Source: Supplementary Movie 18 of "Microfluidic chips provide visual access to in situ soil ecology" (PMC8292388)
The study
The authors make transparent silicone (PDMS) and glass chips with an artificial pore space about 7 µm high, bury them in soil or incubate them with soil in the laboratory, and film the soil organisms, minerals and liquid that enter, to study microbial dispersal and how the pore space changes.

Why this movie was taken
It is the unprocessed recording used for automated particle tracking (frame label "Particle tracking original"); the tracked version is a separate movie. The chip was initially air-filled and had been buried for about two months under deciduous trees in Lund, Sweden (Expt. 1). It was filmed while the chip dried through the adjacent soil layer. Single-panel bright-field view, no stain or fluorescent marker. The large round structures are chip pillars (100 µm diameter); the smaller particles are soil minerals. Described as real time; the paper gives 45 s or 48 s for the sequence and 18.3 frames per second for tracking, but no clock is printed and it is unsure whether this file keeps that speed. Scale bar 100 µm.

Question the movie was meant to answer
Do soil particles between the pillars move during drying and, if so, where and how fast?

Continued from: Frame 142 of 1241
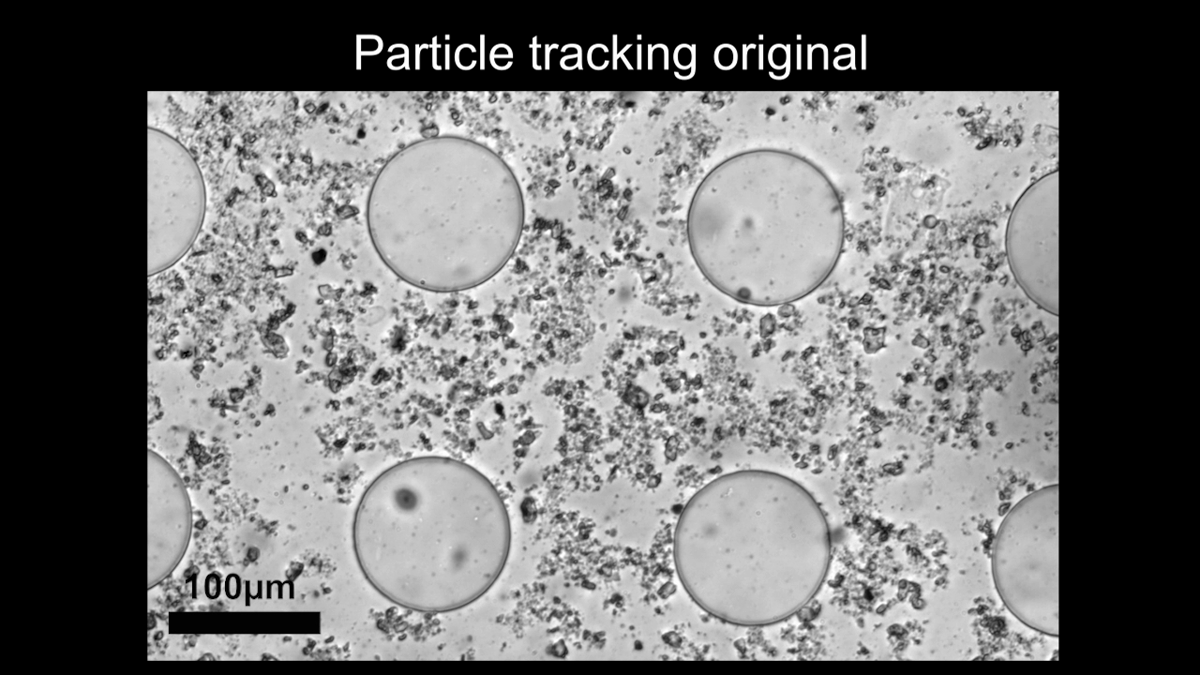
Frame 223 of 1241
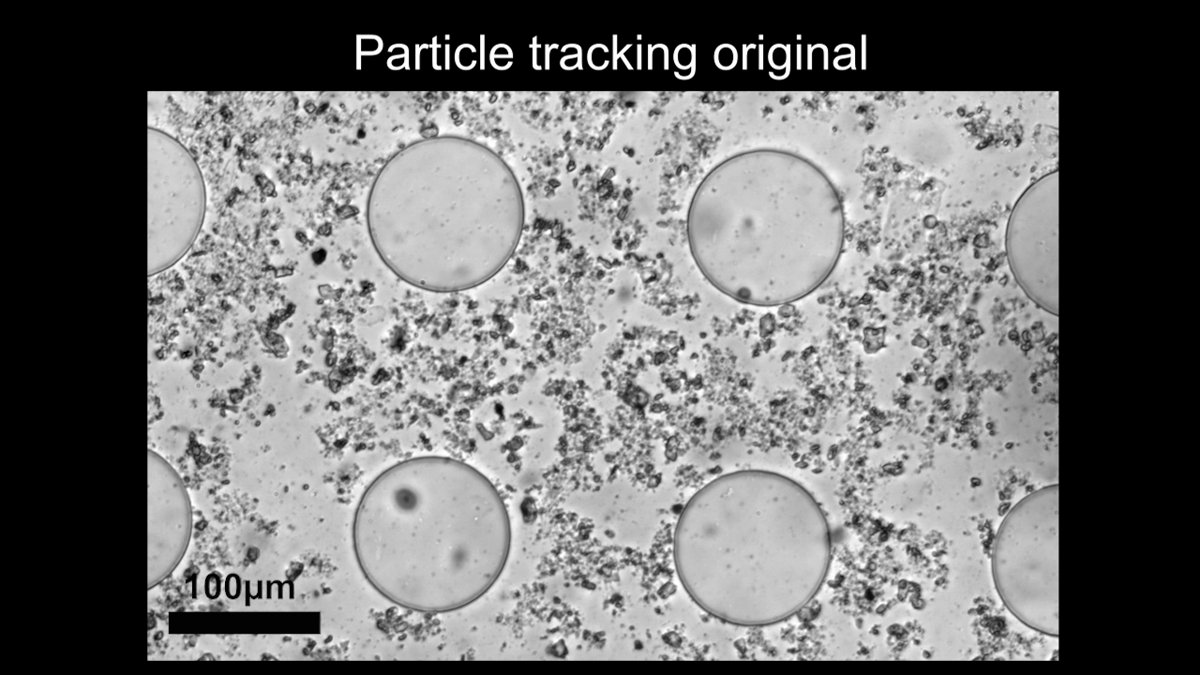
The flow now shifts coarse grains, although most of the framework holds. Over about 3 s, a small group of coarse grains above the lower left-central pillar, stationary until now, slides about 7 µm toward that pillar in a little over a second and stops again. In the uppermost passage, the coarse grain caught on the small clump rolls over it, comes free and is carried out of the field, so the catch lasted only about 2 s.

Neither passage shows a clear change in speck speed, so no surge is needed: a grain pressed by a constant current can creep, pivot on its contact and suddenly let go. About 95 % of the grain patches still lie within a micrometre of where they began, including the porous fine-grained patches below the upper left-central pillar.

Specks keep streaming through the lower right channel and around the central pillars. The probable amoeba's vacuole moves about 3 µm farther down the cell, near 1 µm/s, and its lower margin advances into the grain bed. No air–water front has crossed, so the pores remain water-filled.

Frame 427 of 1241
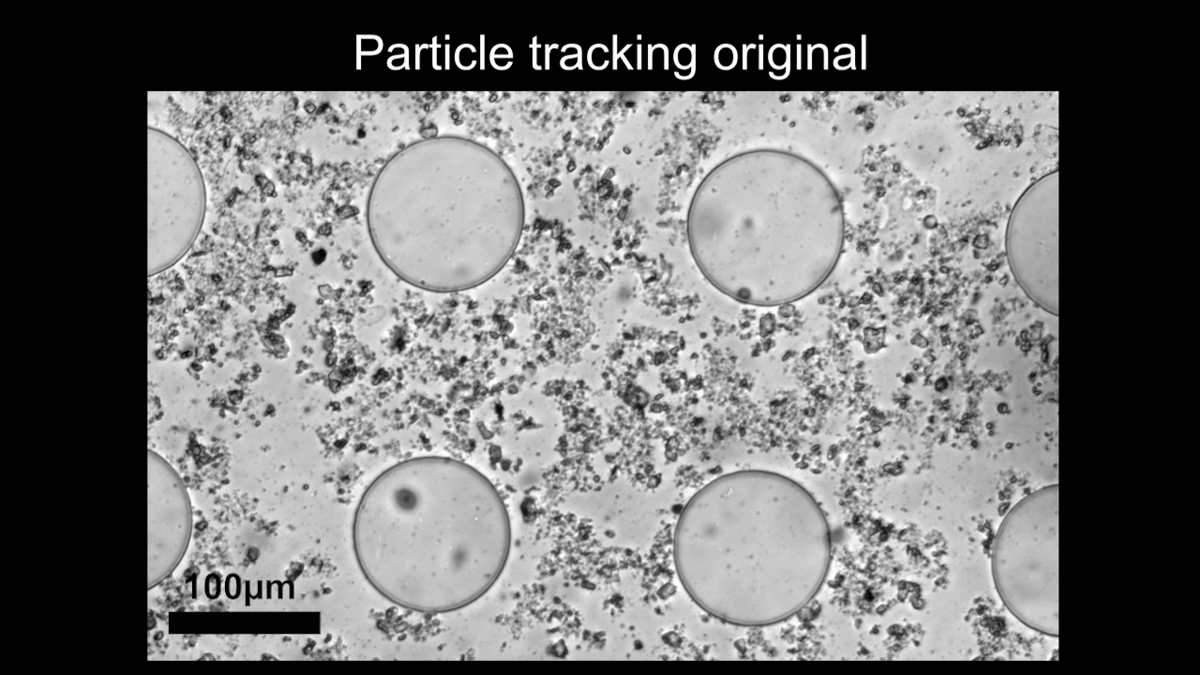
Steady flow keeps working loose grains free. During these roughly 8 s, the coarse grains beside the lower left-central pillar slide another 12 µm toward it at about 7 µm/s, pivot, partly break up and lodge, while grains just above stay put. Below the upper right-edge pillar, a round grain about 7 µm across creeps, detaches from its group and is drawn down the passage at up to about 30 µm/s. It is as wide as the slit is high, so it probably rubs on floor or roof, which fits its halting course beside faster specks.

Specks stream throughout, at about the same speeds as before, so these releases need no stronger flow. Drying elsewhere probably supplies the suction; no air–water front is visible here.

Between the two upper right pillars, the probable amoeba is crawling. Its upper corner draws in, its lower margin presses into the grain bed, and its vacuole moves about 7 µm while swelling and rounding. A dark grain at its rear is drawn along by several micrometres, and granules stream forward inside at about 3–5 µm/s. Mineral grains here are therefore moved by a cell as well as by water.

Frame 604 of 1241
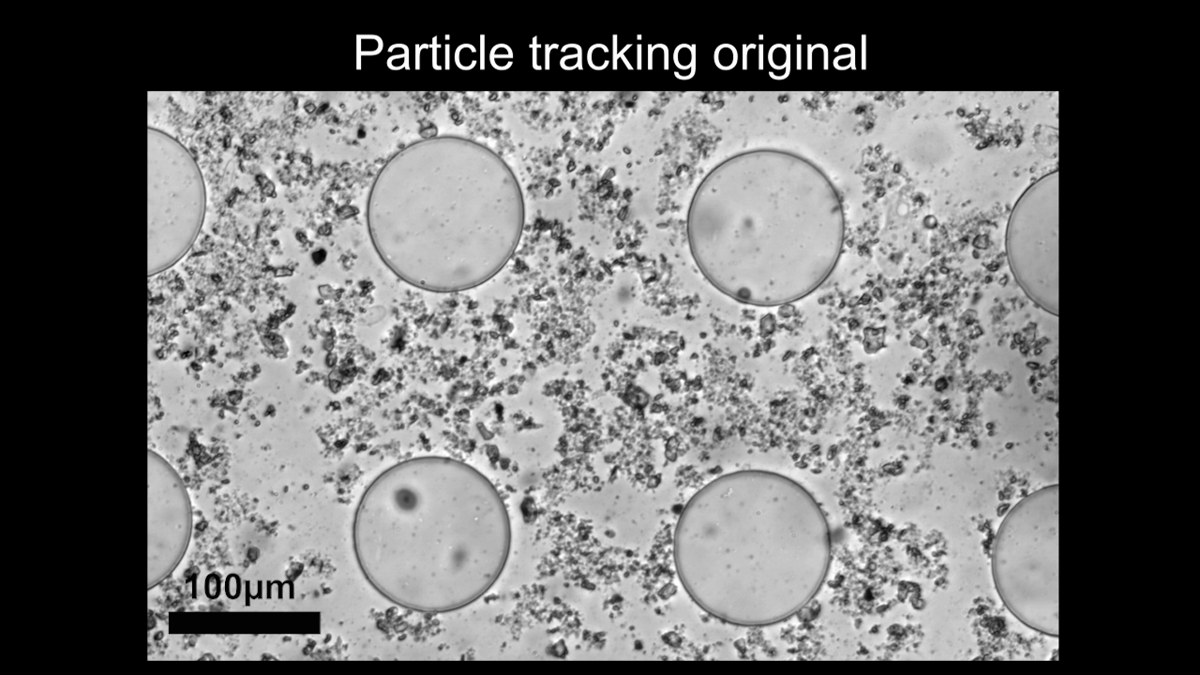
The pore space is still rearranging piecemeal in a steady current. Over about 7 s, the round coarse grain released below the upper right-edge pillar is carried on through the channel between the lower right pillars. It pauses and brushes against clusters on the way and leaves the field near the end. Its whole journey exceeds 200 µm, at an average of about 20 µm/s, well below the finer specks around it. In the group it left, the remaining grains tilt, and an elongated grain swings free and wedges again a few micrometres below.

Most of the framework stays fixed: about 97 % of patches move less than a micrometre, including the coarse grains now lodged beside the lower left-central pillar. Removing one grain seems to loosen its neighbours, probably by taking away support and opening a gap to the current.

The probable amoeba continues down its passage. Its upper corner draws in, its smooth lower edge advances about 6 µm, and its single round vacuole moves about 5 µm. It pushes grains ahead of it and draws a dark one behind. The rounded neighbour stays put. No air–water front has crossed the field.

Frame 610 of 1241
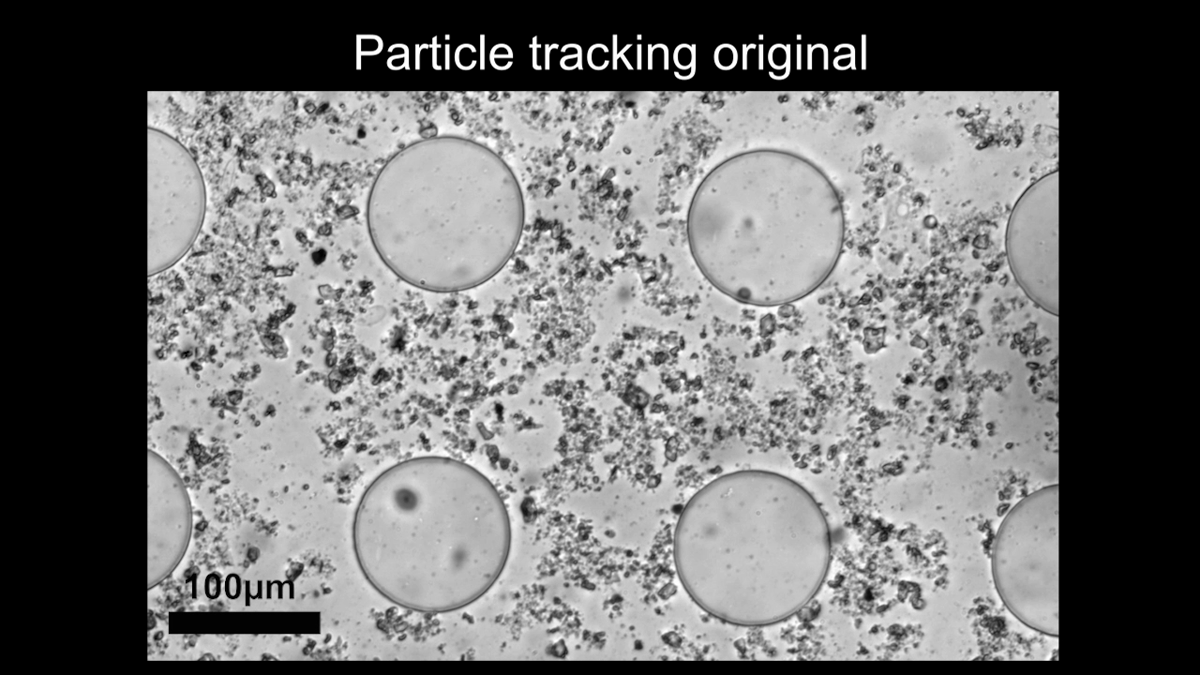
The framework holds over about 0.25 s, but transport does not stop. Past the lower right flank of the lower left-central pillar, a loose clump of grains about 11 µm long tumbles some 20 µm, close to 85 µm/s, on the same route as the finer specks. A clump longer than the slit is high must lie flat or nearly so, and its tumbling in the plane fits shear along the pillar wall.

In the clear pocket between the two lower central pillars, a small speck runs about 20 µm toward the narrow exit beside the pillar, so the water there is moving. The dark fragments and grains in the pocket that stay put must therefore be stuck or wedged, not lying in stagnant water. The group below the upper right-edge pillar keeps its arrangement. The probable amoeba shows no resolvable change, as expected for crawling near 1 µm/s. No air–water front has entered.

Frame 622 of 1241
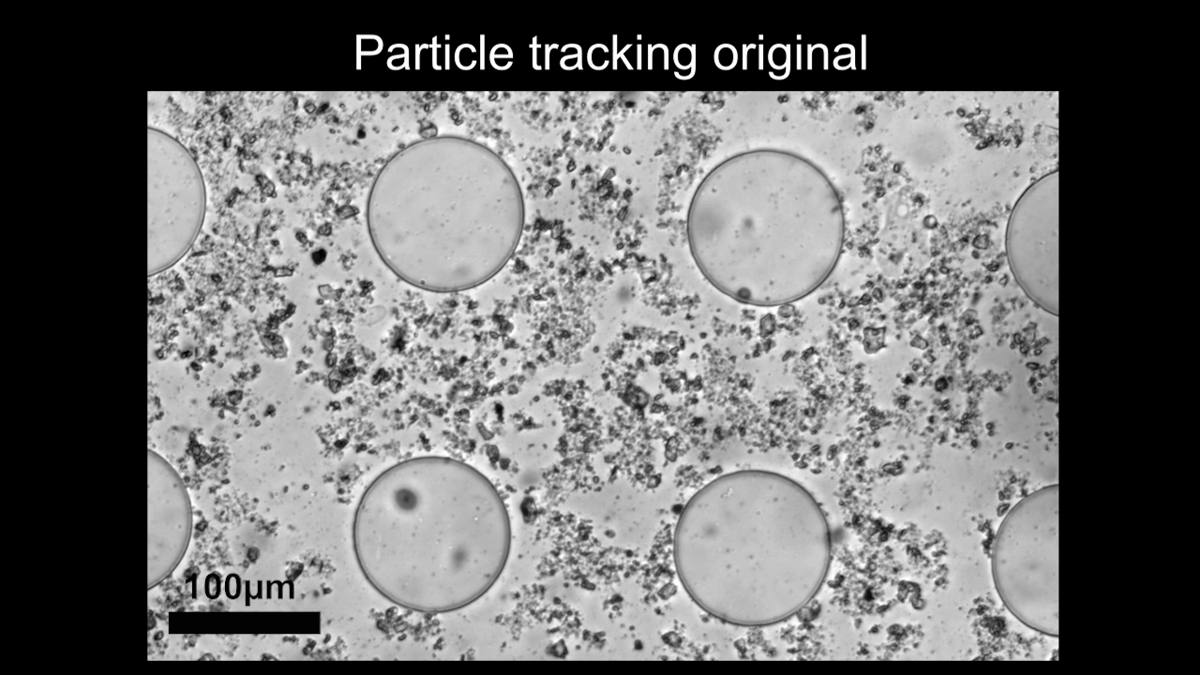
Flow continues around a motionless framework over about 0.5 s. The tumbling clump rounds the lower left-central pillar and moves on into the passage beneath it, slowing where the space widens. In the pocket above that pillar, a pair of specks enters side by side and passes around the right side of a stuck, ragged fragment, keeping formation. Two particles that hold their spacing are being carried by the same streamlines, which separate swimmers would not do.

Around the upper right-central pillar, specks slide down the left flank and along the gap beneath it at about 20–30 µm/s. The fine-grained patch on that flank, the coarse grains lodged beneath and a small dark grain in the gap all hold, so this grain is attached or wedged in moving water. Its outline seems to change only when specks pass close by.

No coarse framework grain comes loose in this interval, and no air–water front enters.

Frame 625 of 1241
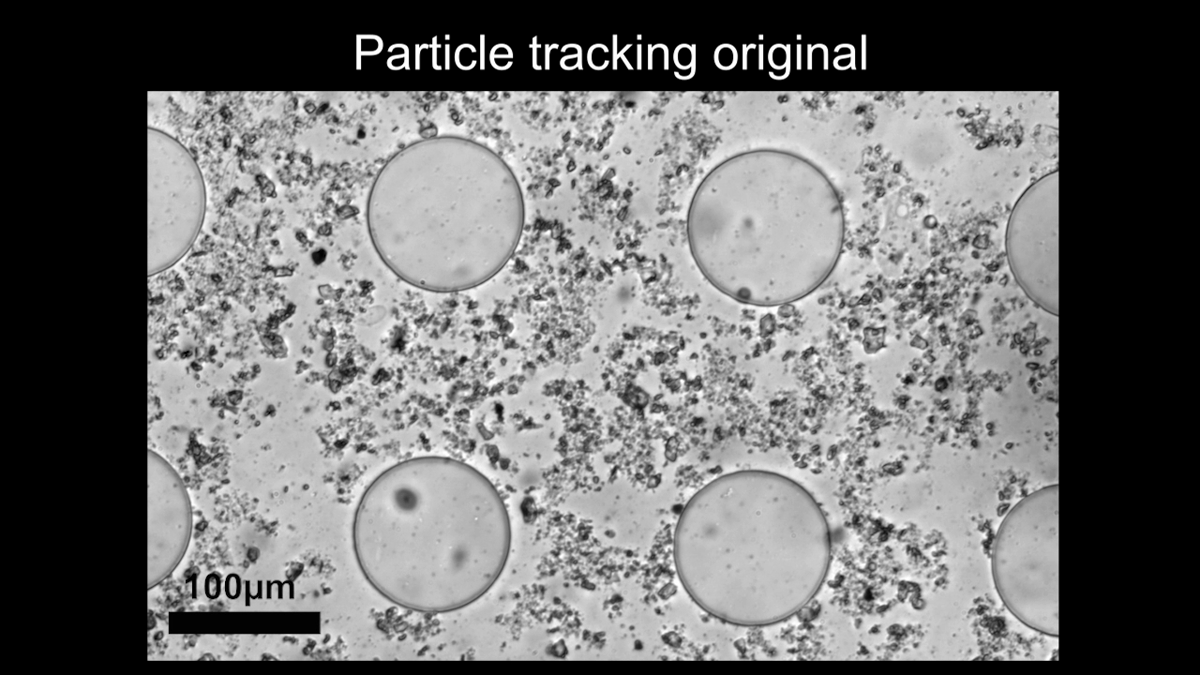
The framework shows no rearrangement over about 0.12 s, but the stream through it is still visible. In the pocket above the lower left-central pillar, the paired specks move about 6–7 µm toward the pillar's flank, and a larger grain coming through the pocket's narrow inlet covers about 14 µm. That is roughly 55 and 115 µm/s, the faster value being in the tighter place.

Around the upper right-central pillar, the fine-grained patch on the left flank, the coarse grains lodged beneath and the small dark grain in the gap keep both place and outline while specks drift past. Grains that stay put in moving water are held by adhesion, wedging or slime, or by shelter close to a wall; this interval cannot tell these apart. No air–water front has entered, so they have still not faced the capillary pull of a passing meniscus.

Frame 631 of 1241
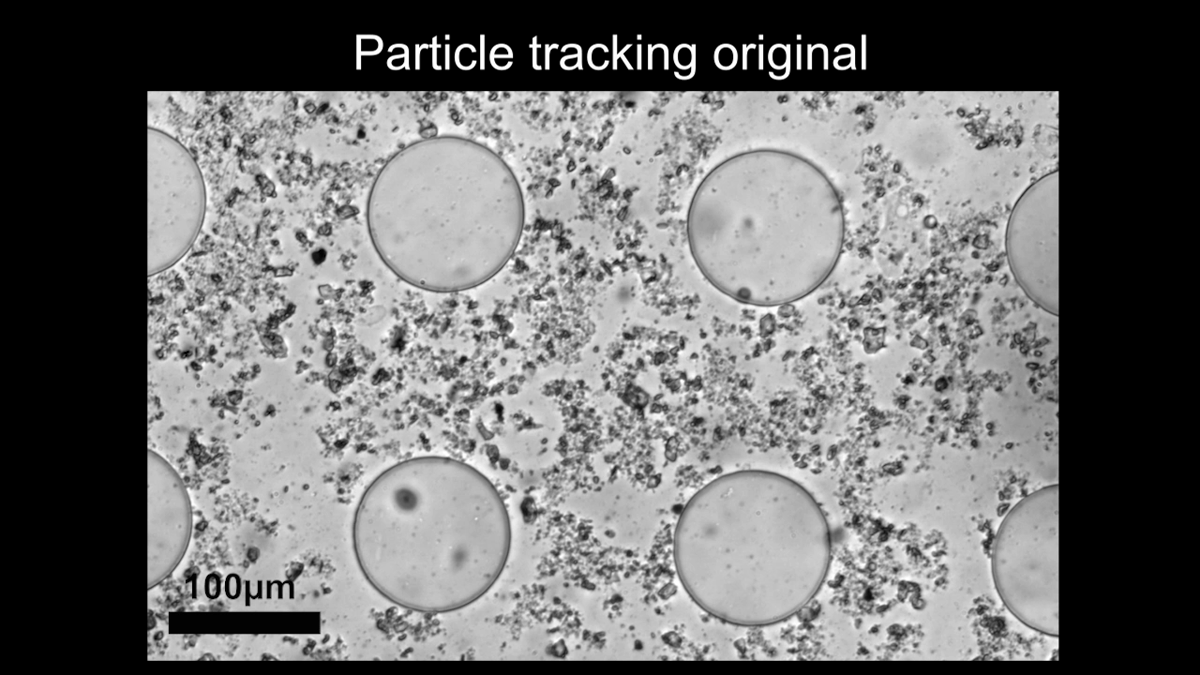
Just above the lower left-central pillar, water carries loose particles past grains that do not yield. Over about 0.25 s, the larger grain moves some 17 µm through the clear pocket at about 70 µm/s, curving around the ragged dark fragments, and the paired specks ahead of it converge on the exit beside the pillar. The fragments neither drift nor turn in this current, so they are firmly attached or wedged. The coarse grains that slid here earlier also hold, which shows they are lodged again, probably against the pillar, roof or one another.

The particles pass on the open side of the lodged group, between it and the opposite cluster, and leave the pillar-side gap unused. The porous fine-grained patch below the upper left-central pillar keeps its edge, with no grain visibly peeling off. No air–water front has entered, and this steady carriage shows that the passage is continuous liquid.

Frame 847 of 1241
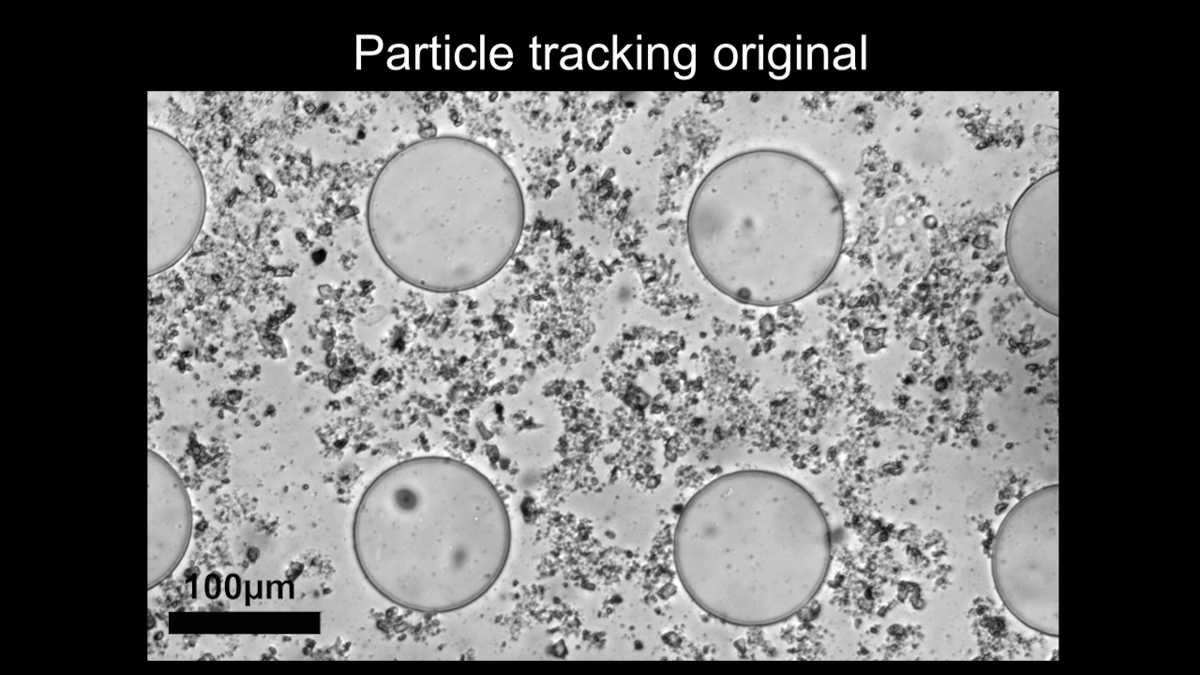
The flattened amoeba between the two upper right pillars keeps crawling down its passage through the grains. Over roughly 9 s its body, about 40 by 65 µm with a smooth lower edge, advances several micrometres into the grain bed while its upper end draws in. The rounded neighbour stays put. The dark grain it had been drawing along at its rear is now left behind, after a total journey of about 15 µm.

Its round, clear vacuole moves about 6 µm down the body and stays about 6 µm across, slightly brighter. In other amoebae, contractile vacuoles fill and expel water, but no emptying is shown here. Crawling at somewhat under 1 µm/s would account for its displacement. In Amoeba proteus, contraction of the actomyosin cortex drives cytoplasm forward (PMC9986612); a similar motor here is a guess.

Water still streams through the main channels at unchanged speeds, carrying more coarse clumps. One of them travels about 175 µm from the pocket around the lower left-central pillar. No air–water front has entered, so the cell's surroundings remain wet.

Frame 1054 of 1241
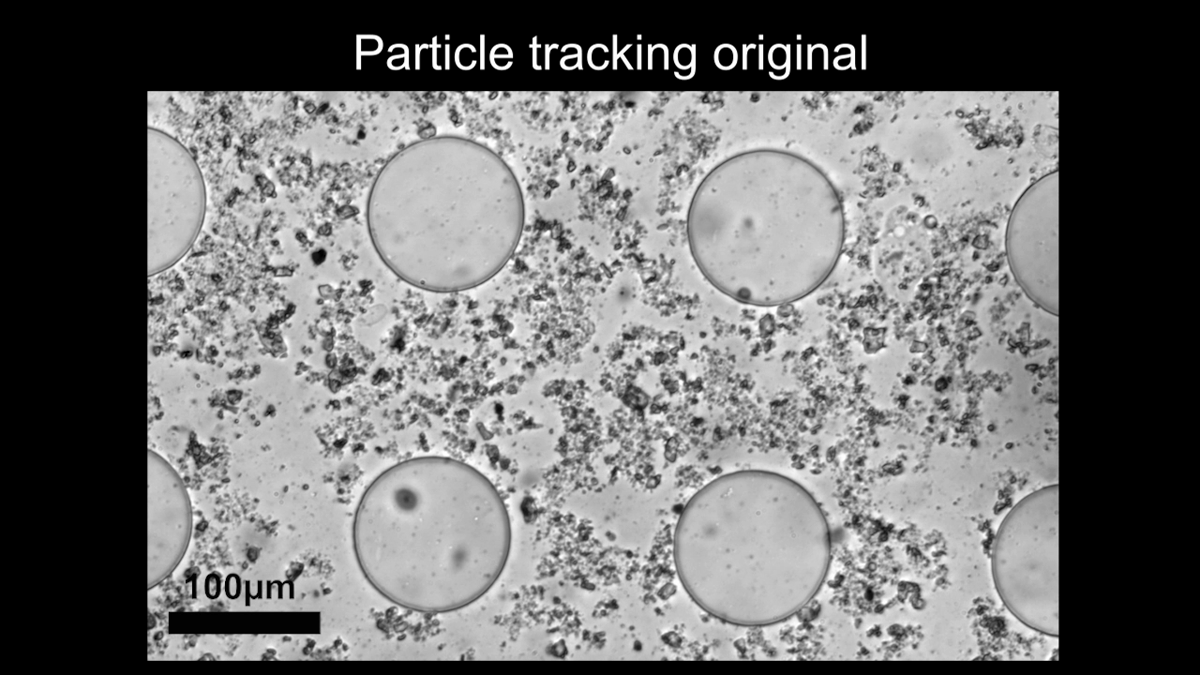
The probable amoeba between the two upper right pillars keeps moving and pushes into the grains ahead of it. Over about 8 s, its smooth, rounded lower end extends several micrometres farther, its upper end draws in about as much, and its bright vacuole shifts about 8 µm the same way. The grains in its path are displaced while the rounded neighbour stays put, so the cell is rearranging its own pore wall. Elsewhere about 96 % of the framework stays within a micrometre.

The vacuole moves at roughly 1 µm/s, in pace with both ends, so it is mainly carried by the whole body crawling. It shows no collapse that would identify it as contractile. Dark granules within the outline could be food or minerals inside the cell, or grains above or below it.

Meanwhile specks and coarse grains still stream through the lower right channel and around the central pillars. Near the left edge a dark grain that had slowly swung on its cluster has broken away. No air–water front has entered, so drying has not visibly cut off the cell's water.

